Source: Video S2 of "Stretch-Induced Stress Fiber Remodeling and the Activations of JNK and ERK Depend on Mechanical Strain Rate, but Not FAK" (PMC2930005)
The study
The authors culture cells on elastic silicone membranes, stretch the membranes in different patterns and at different rates, and examine actin stress fibers, cell spreading and intracellular signaling.

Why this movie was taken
It is one of a set of live recordings of cells under cyclic equibiaxial stretch (equal in all directions in the membrane plane) at different frequencies; here 10% stretch at 0.01 Hz, a slow cycle. The cells are U2OS human osteosarcoma cells stably expressing GFP-actin, shown in grayscale; the label marks stress fibers and also gives some diffuse cytoplasmic signal. Single panel, laser scanning confocal, 60x water-dipping objective. The first image was taken immediately before stretching began. Afterwards, cycling was paused about every 5 min for roughly 30 s to refocus and capture an image with the membrane unstretched. There are 13 frames, with a printed clock running from 0 to 60 min. No scale bar is visible in the frames seen.

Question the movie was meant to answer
What, if anything, happens to the cell's outline, spread area and actin fibers over an hour of this stretch?

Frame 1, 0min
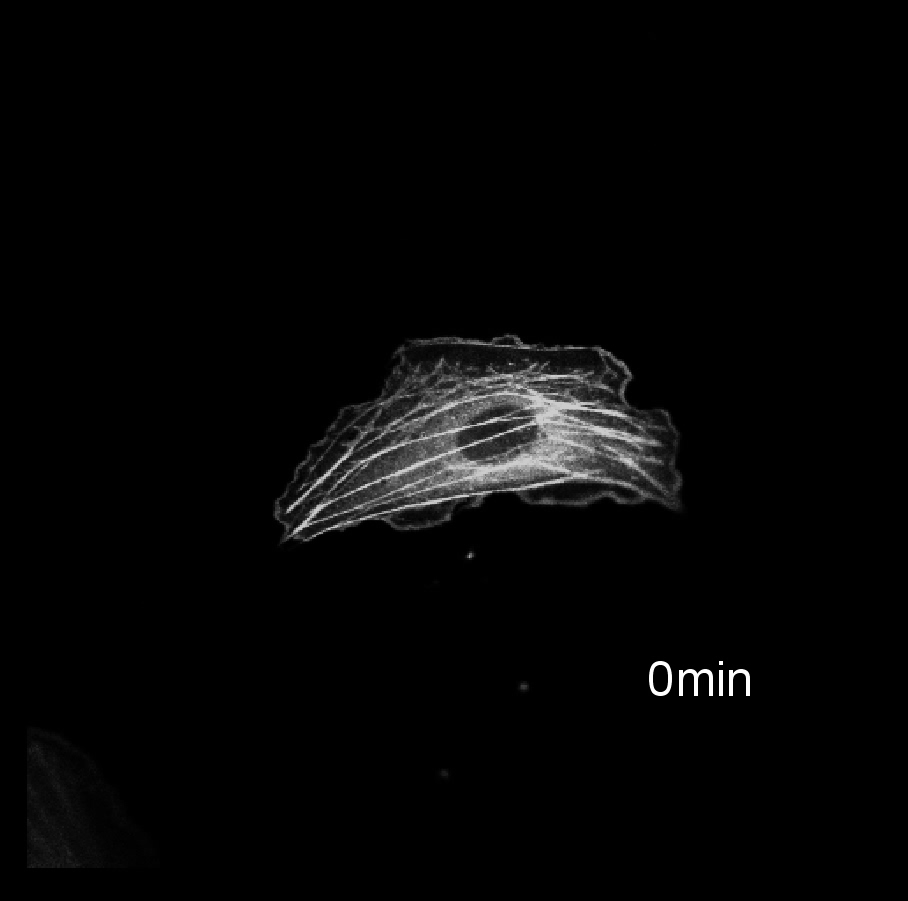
This U2OS cell carries its own tension through stress fibers, bundles of actin and myosin II that usually end at integrin-based focal adhesions. Through them the cell pulls on the silicone membrane, and the membrane's stretch is passed back to the cell. Only actin is labelled here, so myosin and adhesions are inferred. In other work, fibers under cyclic uniaxial stretch tend to turn away from the stretch axis. Equibiaxial stretch offers no less-strained direction, so the cell must tolerate the strain, remodel or dismantle fibers, or change its spreading. At 0.01 Hz each cycle lasts 100 s, probably slow enough for myosin sliding and actin turnover to relax much of the added tension.

Before stretching, the cell is well spread and already polarized in its fiber architecture. Long GFP-actin bundles run from its tapered end past the nucleus, which excludes the label, and several converge beside it before fanning toward the opposite end. A thick bundle spans the concave edge, probably bearing tension between anchored ends. Finer, curved fibers lie behind the convex edge, where a thin, fiber-poor lamella has an actin-rich rim. Small lamellae also extend past the concave bundle, suggesting active protrusion, though one frame cannot show motion. This is the baseline for outline, area and fibers.

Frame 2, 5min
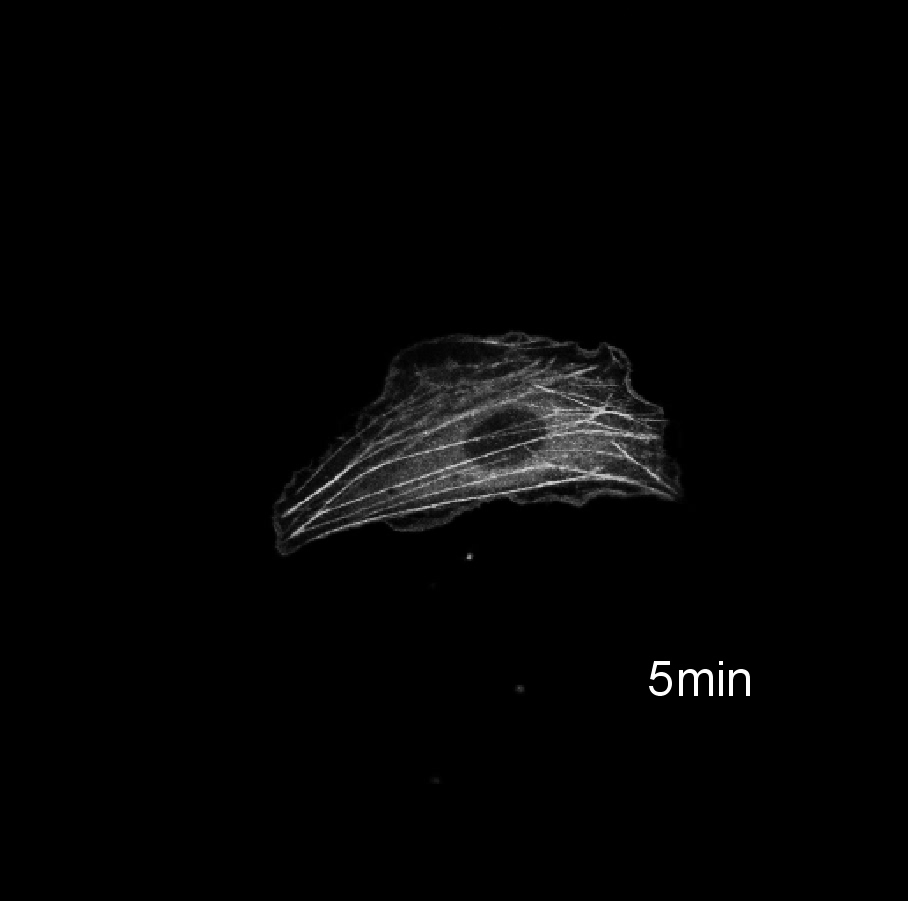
After about three slow cycles, the cell keeps its anchorage and most of its long tension-bearing fibers, while its broad end remodels actin fast. The bundles from the tapered end past the nucleus, and the one spanning the concave edge, remain continuous and straight, so there is no wholesale fiber breakdown. Spread area stays within about 1% of its starting value.

The broad end changes most. The dense convergence beside the nucleus is gone, along with much of the thick fan it fed, and a smaller star-like junction lies roughly two-thirds of a nuclear length farther toward that end. The nucleus has shifted the same way by about an eighth of its length. Some fibers have probably detached, slipped or merged, shifting the balance of pull between myosin-rich bundles. Specks on the membrane are about as sharp as before, so focus alone is unlikely to explain this.

The margin trades ground rather than growing: it fills the notch where the convex edge meets the broad end and extends at the tapered tip, while the convex flank near the tapered end and part of the broad-end rim draw back. The generally weaker GFP-actin signal could reflect imaging or bleaching, so it does not by itself show actin loss.

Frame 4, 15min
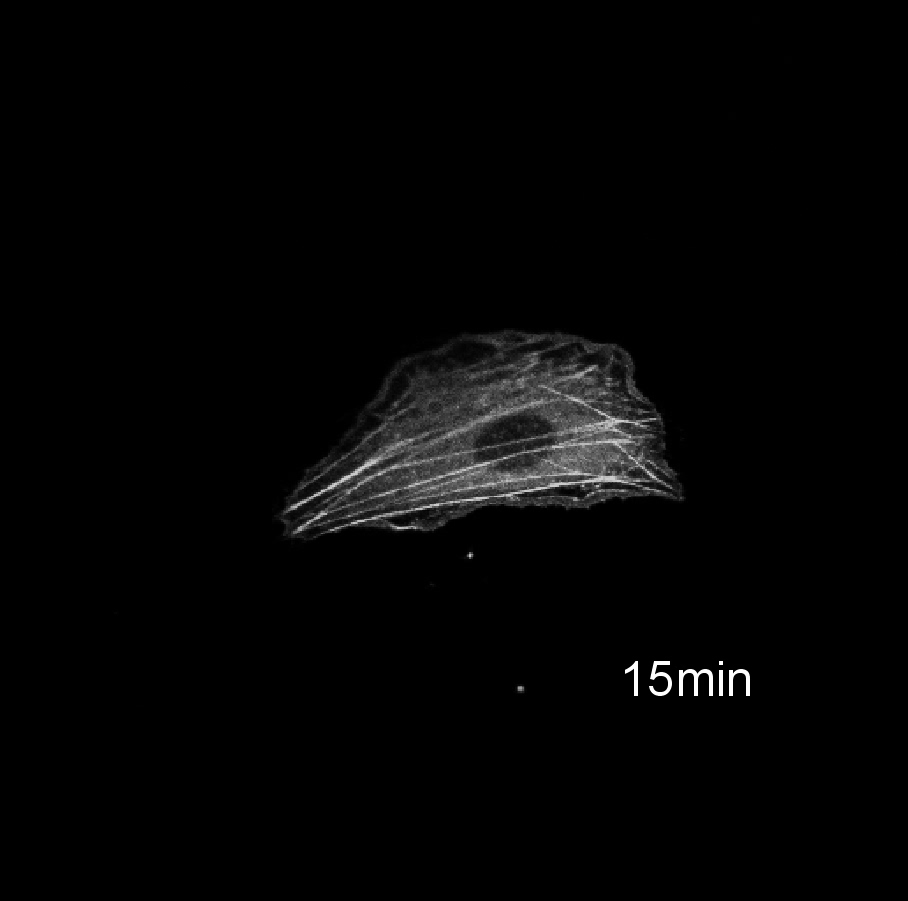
By 15 min, after about nine slow cycles, the cell still holds its long stress fibers and its spread area, so its contractile framework is tolerating the strain rather than being dismantled. The bundles over the nucleus and along the concave edge remain straight and similarly oriented, presumably because their end adhesions hold and their subunits turn over without loss of the fiber.

At the broad end, the star-like junction has resolved into a simpler convergence of straighter fibers, a change already visible at 10 min. Its kinked branches were probably slack or unevenly loaded pieces that myosin pulled taut or that merged with neighbours.

The margin is more dynamic. The thin lamella at the tapered tip has drawn back almost to the fiber ends, while the convex edge has smoothed into a more continuous actin rim. A short, dense actin strand now edges a concave-side lamella, perhaps a folding ruffle or a young contractile arc. Finer convex-side fibers look fainter, but focus could explain that.

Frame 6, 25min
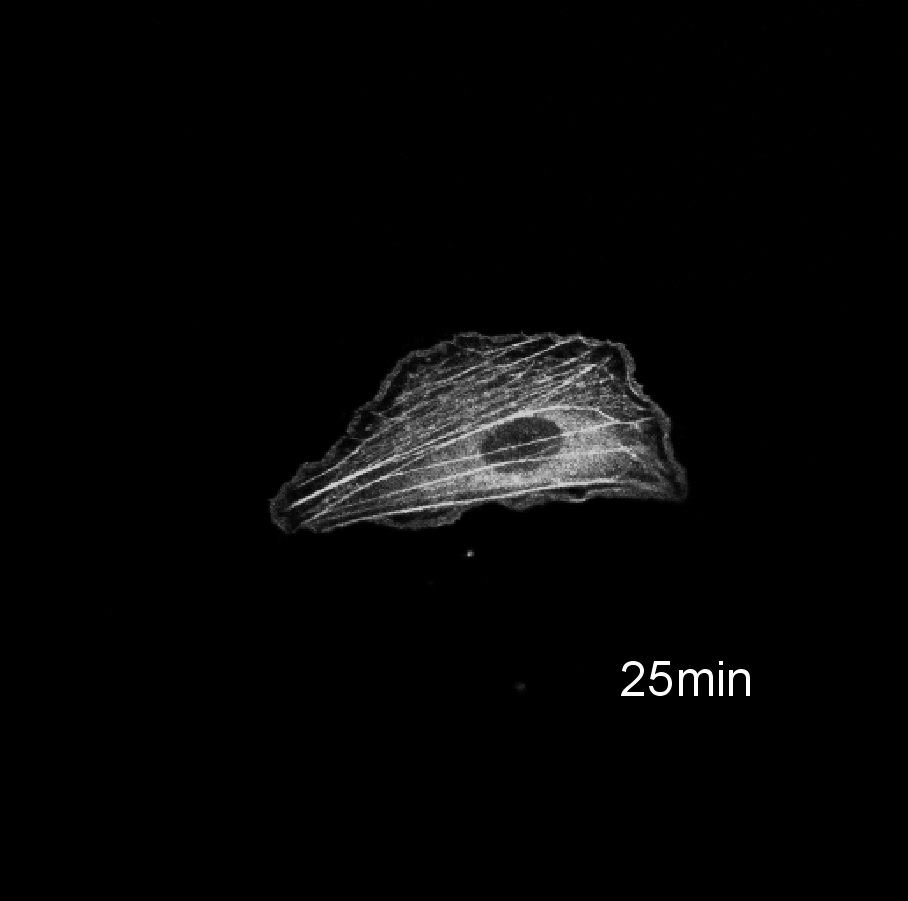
By 25 min, after roughly fifteen slow cycles, the cell is bringing its convex-side stress fibers into line with those of the tapered end, while pushing its margin outward. Straight, parallel fibers now reach the convex edge, across what was a fiber-poor lamella at 0 min. Their mean direction differed from that of the tapered-end fibers by about 20° then, by about 8° at 15 min and by only about 2° now. Some of their added crispness since 15 min is probably focus, but a change of focus would not turn fibers, so existing bundles have probably rotated or new ones assembled along the dominant axis of tension.

A thin, actin-rimmed lamella extends beyond the fiber ends at the tapered tip and along the adjoining convex flank. Most of this advance came after 20 min, so it probably reflects a burst of branched-actin assembly, and spread area rises by about 3% from 15 min. On the concave side, the dense actin strand has gone and a flatter lamella fills its place, which fits a transient ruffle or arc better than a maturing stress fiber.

At the broad end, the oblique fibers running to the concave-side corner have faded, and the strand that slanted across the junction survives only in part, joined to a curved bundle skirting the nucleus. The nucleus has now moved about a third of its length toward that end since 0 min.

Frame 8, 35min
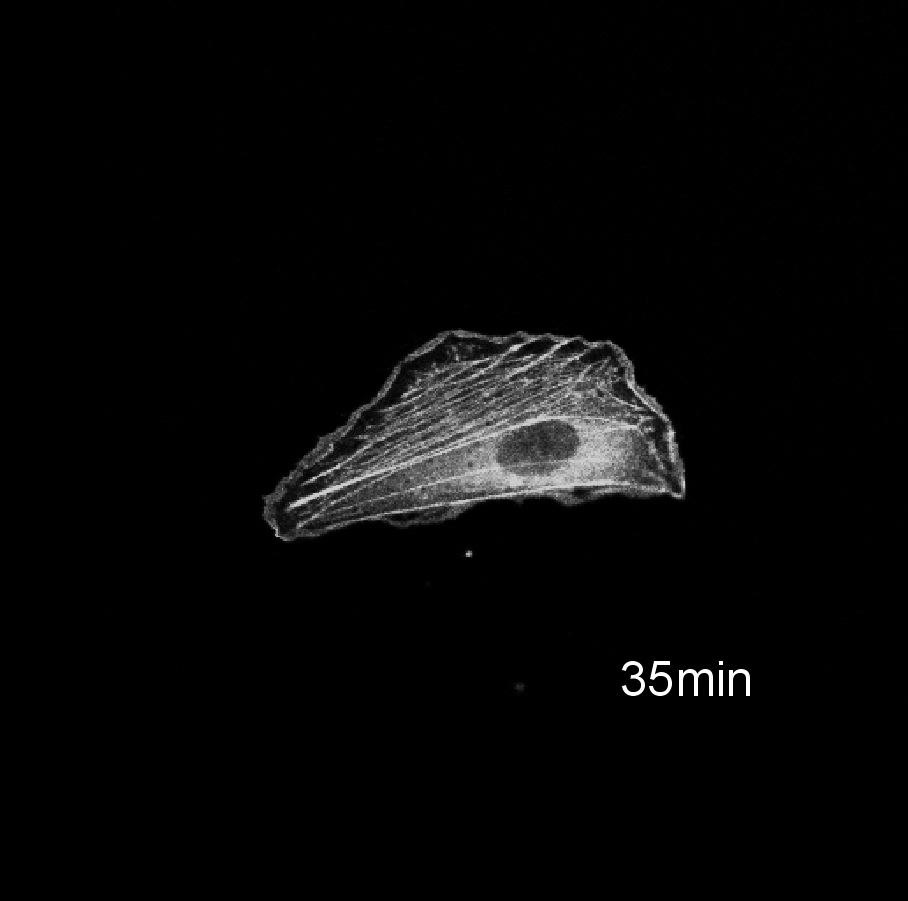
By 35 min, after about twenty slow cycles, the cell has lost or released fibers spanning its nucleus, while its main stress-fiber array survives. The straight bundle crossing the nucleus was still sharp at 30 min and is now absent, and the one beside its concave flank is only a faint trace. The surrounding cytoplasm looks brighter and more diffuse, yet specks on the membrane look much as they did at 25 min, when the straight bundle was crisp, so a change of focal plane is unlikely to be the whole reason. The bundle arching along the nucleus's convex side, the concave-edge bundle and the parallel convex-side fibers persist.

The nucleus now lies about half its length nearer the broad end than at 0 min. It has been creeping that way since the first cycles and moved somewhat faster over the last 10 min, before and during the loss of the fibers over it. A gradual rebalancing of the forces that position it therefore fits better than a sudden release.

At the broad end, actin condensed along the rim by 30 min and now forms a thick border, perhaps a ruffle, with little net advance. The lamella keeps extending modestly at the tapered tip and fills in the adjoining convex flank, so spread area is about 3% above its starting value.

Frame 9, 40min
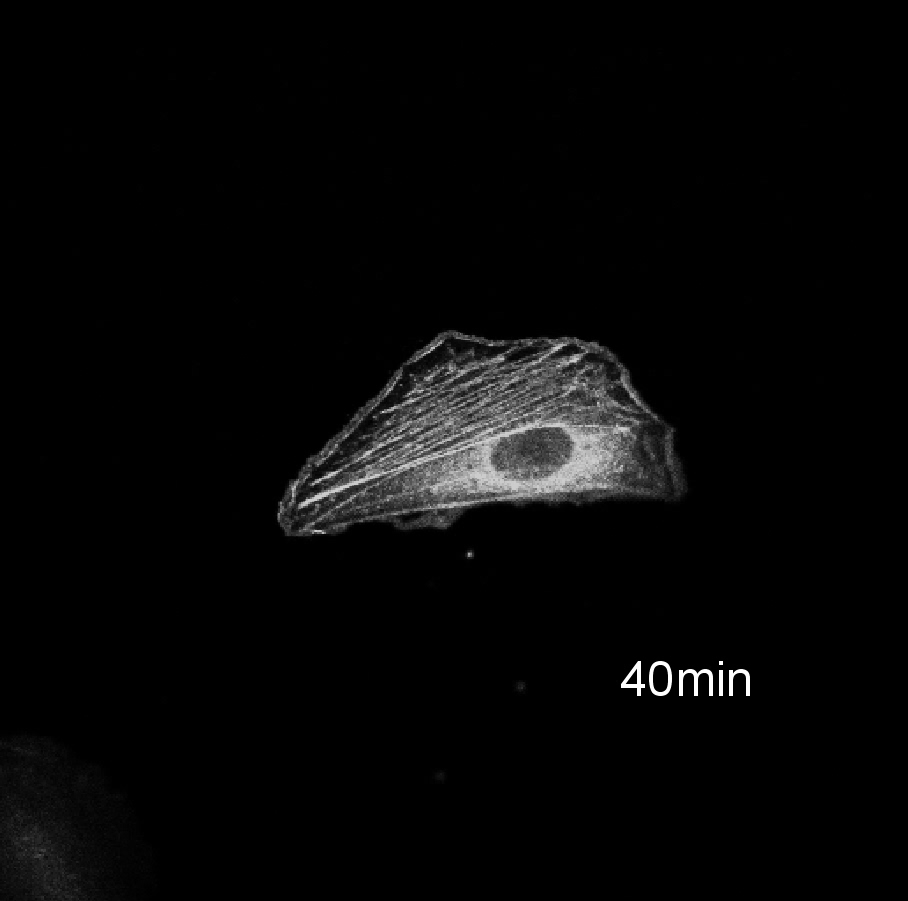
By 40 min, after about 24 slow cycles, the cell has pulled in part of its thin margin while keeping its main contractile array. The lamella at the tapered tip and adjoining convex flank retracts toward the fiber ends, and the margin beside the broad end draws in too, so the earlier advance was transient and spread area falls by about 4%, back to near its starting value. The rim now bows smoothly inward between corners, especially beside the broad end, as expected where a contractile edge is held between adhesions. Protrusion has probably weakened relative to myosin pull and membrane tension.

The parallel convex-side fibers keep their orientation, but the faint trace crossing the concave flank of the nucleus is gone. The concave-edge bundle also blurs toward the broad end, where the thick rim has become diffuse. Local disassembly or a lifted edge could explain this, as could focus. The nucleus moves back slightly and edges toward the concave side, so its shift toward the broad end has stopped for now.

A dim second cell, out of focus, lies at the field's corner in the same place as at 0 min. The images between carry no signal there, so this is a change in imaging, not a cell that migrated in.

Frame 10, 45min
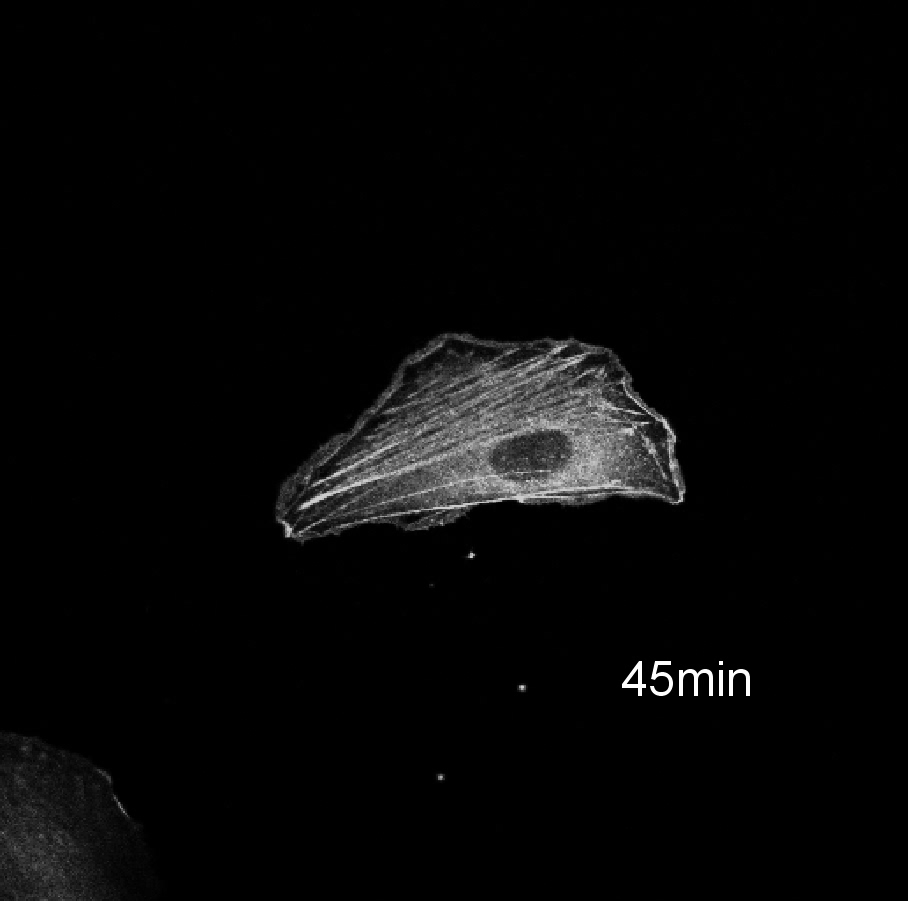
By 45 min, after about 27 slow cycles, the cell still bears tension across its whole span, but without the straight bundle that once crossed its nucleus. The concave-edge bundle runs sharply from the tapered tip to the broad-end corner, and a fine fiber again crosses the nucleus's concave flank. Specks on the membrane and the second cell's actin edge also sharpen, so focus has moved closer to the membrane, and the blurred edge at 40 min was probably focal. The bundle over the nucleus does not come back with them, although it was clear at 15 min, when nearby specks were almost as sharp. Its loss since 30 min was therefore probably real, by disassembly or by sliding off the nucleus.

At the broad end, a taut actin rim borders the lamella, and an oblique strand points toward the concave-side corner. This strand could be newly assembled or just back in focus.

The thin lamella beside the tapered tip advances again along the convex flank, probably by renewed actin polymerization, so spread area holds. The convex-side fibers keep their direction, but the finer ones and the bundle along the nucleus blur, which local thinning or uneven focus could explain.

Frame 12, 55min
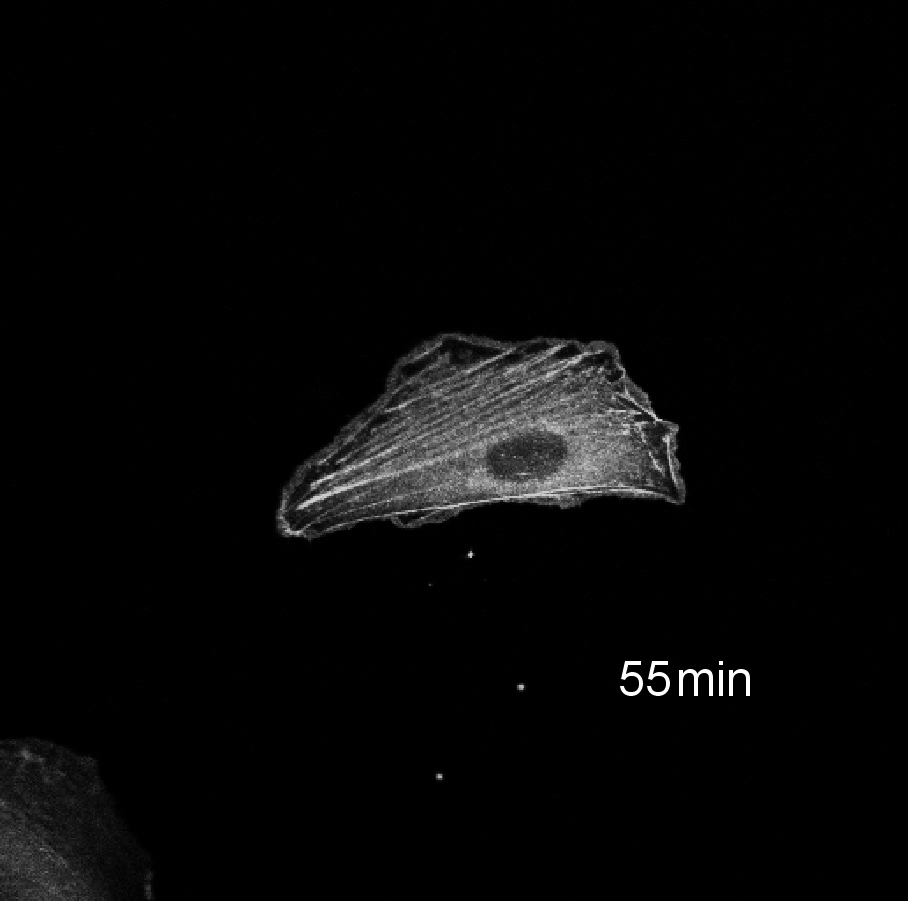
By 55 min, after at most about 33 slow cycles, the cell keeps its contractile array and pushes thin lamellae past its tensed edges. At the broad end, the taut actin rim still formed the boundary at 50 min. Now small lamellae project beyond it, leaving its bright strands inside the margin and a notch where they meet the edge. New branched actin is probably growing past contractile bundles that remain anchored. Similar actin-rimmed margins lie outside fibers at the convex corner and around the tapered tip, and a small lobe extends past the concave-edge bundle beneath the nucleus. Spread area is held or rises slightly.

The fine fiber along the nucleus's concave flank shortens to a fragment by 50 min and stays so. Membrane specks remain sharp at 55 min, so local disassembly or merging with the concave-edge bundle is plausible, though this fiber may lie higher than the membrane. The convex-side fibers are distinct again, which favours uneven focus over thinning at 45 min.

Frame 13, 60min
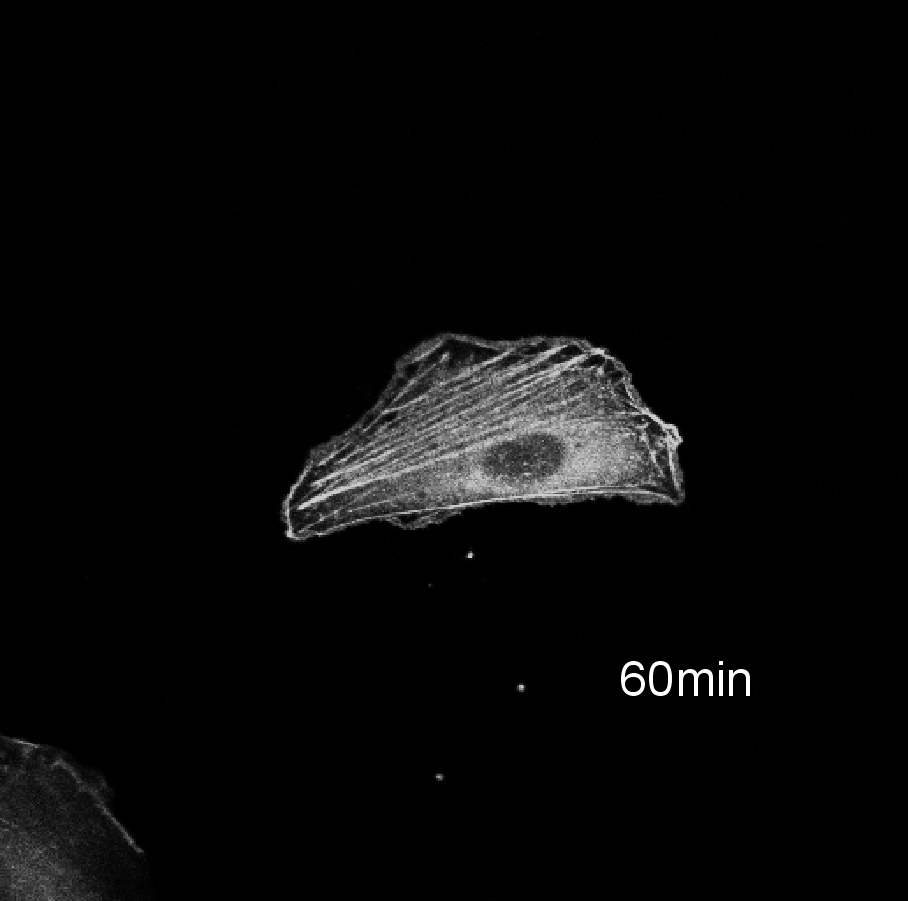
By 60 min, after at most about 36 slow cycles, the cell is drawing parts of its thin margin back onto its contractile array. The lamella around the tapered tip has withdrawn to the fiber ends, leaving a dense actin rim, and part of the adjoining convex flank bows inward again. At the broad end, the recent protrusion has become a thick, folded actin strand that fills the notch, probably a ruffle or an edge gathered by myosin. Small gains here and along the concave edge offset the retraction, so spread area is unchanged from 55 min and within 1% of its value at 0 min.

The concave-edge bundle is still continuous and nearly where it began. The convex-side array is not the original one: its mean direction has turned by about 15° over the hour, mostly by 35 min, to run parallel with the tapered-end fibers, while the fan at the broad end and the bundles over the nucleus have gone. The cell therefore keeps its spread area and a strong stress-fiber population, but rebuilds where and how those fibers run. Slow equibiaxial stretch is probably accommodated by fiber relaxation and turnover, but without an unstretched control, neither the remodeling nor the edge dynamics can be attributed to stretch.

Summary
This U2OS cell carries its own tension in actin stress fibers, presumably myosin-driven and anchored by adhesions, while branched actin probably extends its thin margins. At 0 min, long fibers cross the nucleus and converge beside it, then fan across the broad end. By 5 min that convergence has broken up into a smaller junction nearer the broad end. Over the next half hour the convex-side fibers turn and straighten until they run parallel with the tapered-end fibers, the broad-end fan disappears, and the nucleus creeps about half its length toward the broad end. Between 30 and 35 min the straight bundle over the nucleus is lost. The parallel array persists to 60 min, as does the bundle spanning the concave edge. Thin lamellae at the tapered tip extend by 5 min, retract by 15, advance again by 25–35, retract by 40, and move out and back once more before 60. Slow strain probably allows fibers to relax and turn over without collapse. In endothelial cells, 0.01 Hz uniaxial stretch likewise gave no fiber alignment, and a model explains this by fibers readjusting their extension as fast as they are stretched (PMC2656616).

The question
The cell stays spread: its area remains within about 3% of the starting value and ends within 1% of it, while its outline fluctuates locally. Its stress fibers persist as a population but are rearranged: the convex-side array turns by about 15°, mostly by 35 min, and fibers over the nucleus and across the broad end are lost. Comparing 0 with 60 min shows this best; 5, 15 and 35 min show the transition. In the study's companion movie at 1 Hz and the same strain, the two cells fully in view lose about 15% of their area within 5 min and about a quarter by 60 min, so the absence of retraction here fits a dependence on stretch rate. Cells held after a single stretch or release show no such retraction either, yet they also move lamellae and rearrange fibers, so this cell's remodeling need not be caused by cycling. The answer rests on one cell, with no unstretched control, variable focus, and images taken only at rest.

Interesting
1. The nucleus drifts toward the broad end from the first cycles until about 35 min, then slips partly back while continuing toward the concave edge. The drift begins well before the bundle over it is lost, so that loss cannot have started it. In migrating fibroblasts, moving dorsal actin cables coupled to the nuclear envelope position the nucleus (PMC8043254); something similar is possible here. The displacement is fairly certain, its cause is not. Image z-stacks with a nuclear label, and cut individual fibers by laser or disrupt nucleus–actin linkers.

2. The convex-side fibers become parallel with the tapered-end fibers, although equibiaxial strain offers no preferred direction. Cell shape and existing adhesions may guide them. I am fairly confident of the turn, since focus alone would not rotate fibers, but not of whether old fibers rotated or new ones replaced them. Image actin and paxillin through depth with an unstretched control, and repeat on micropatterned shapes.

3. The tapered-tip lamella extends and retracts while its neighbouring fibers stay anchored, which suggests that protrusion is partly uncoupled from the contractile array. The cycling is clear, but its independence is a guess. Sample edges faster with adhesion and myosin markers, and inhibit Arp2/3 or myosin at several stretch rates, including none.

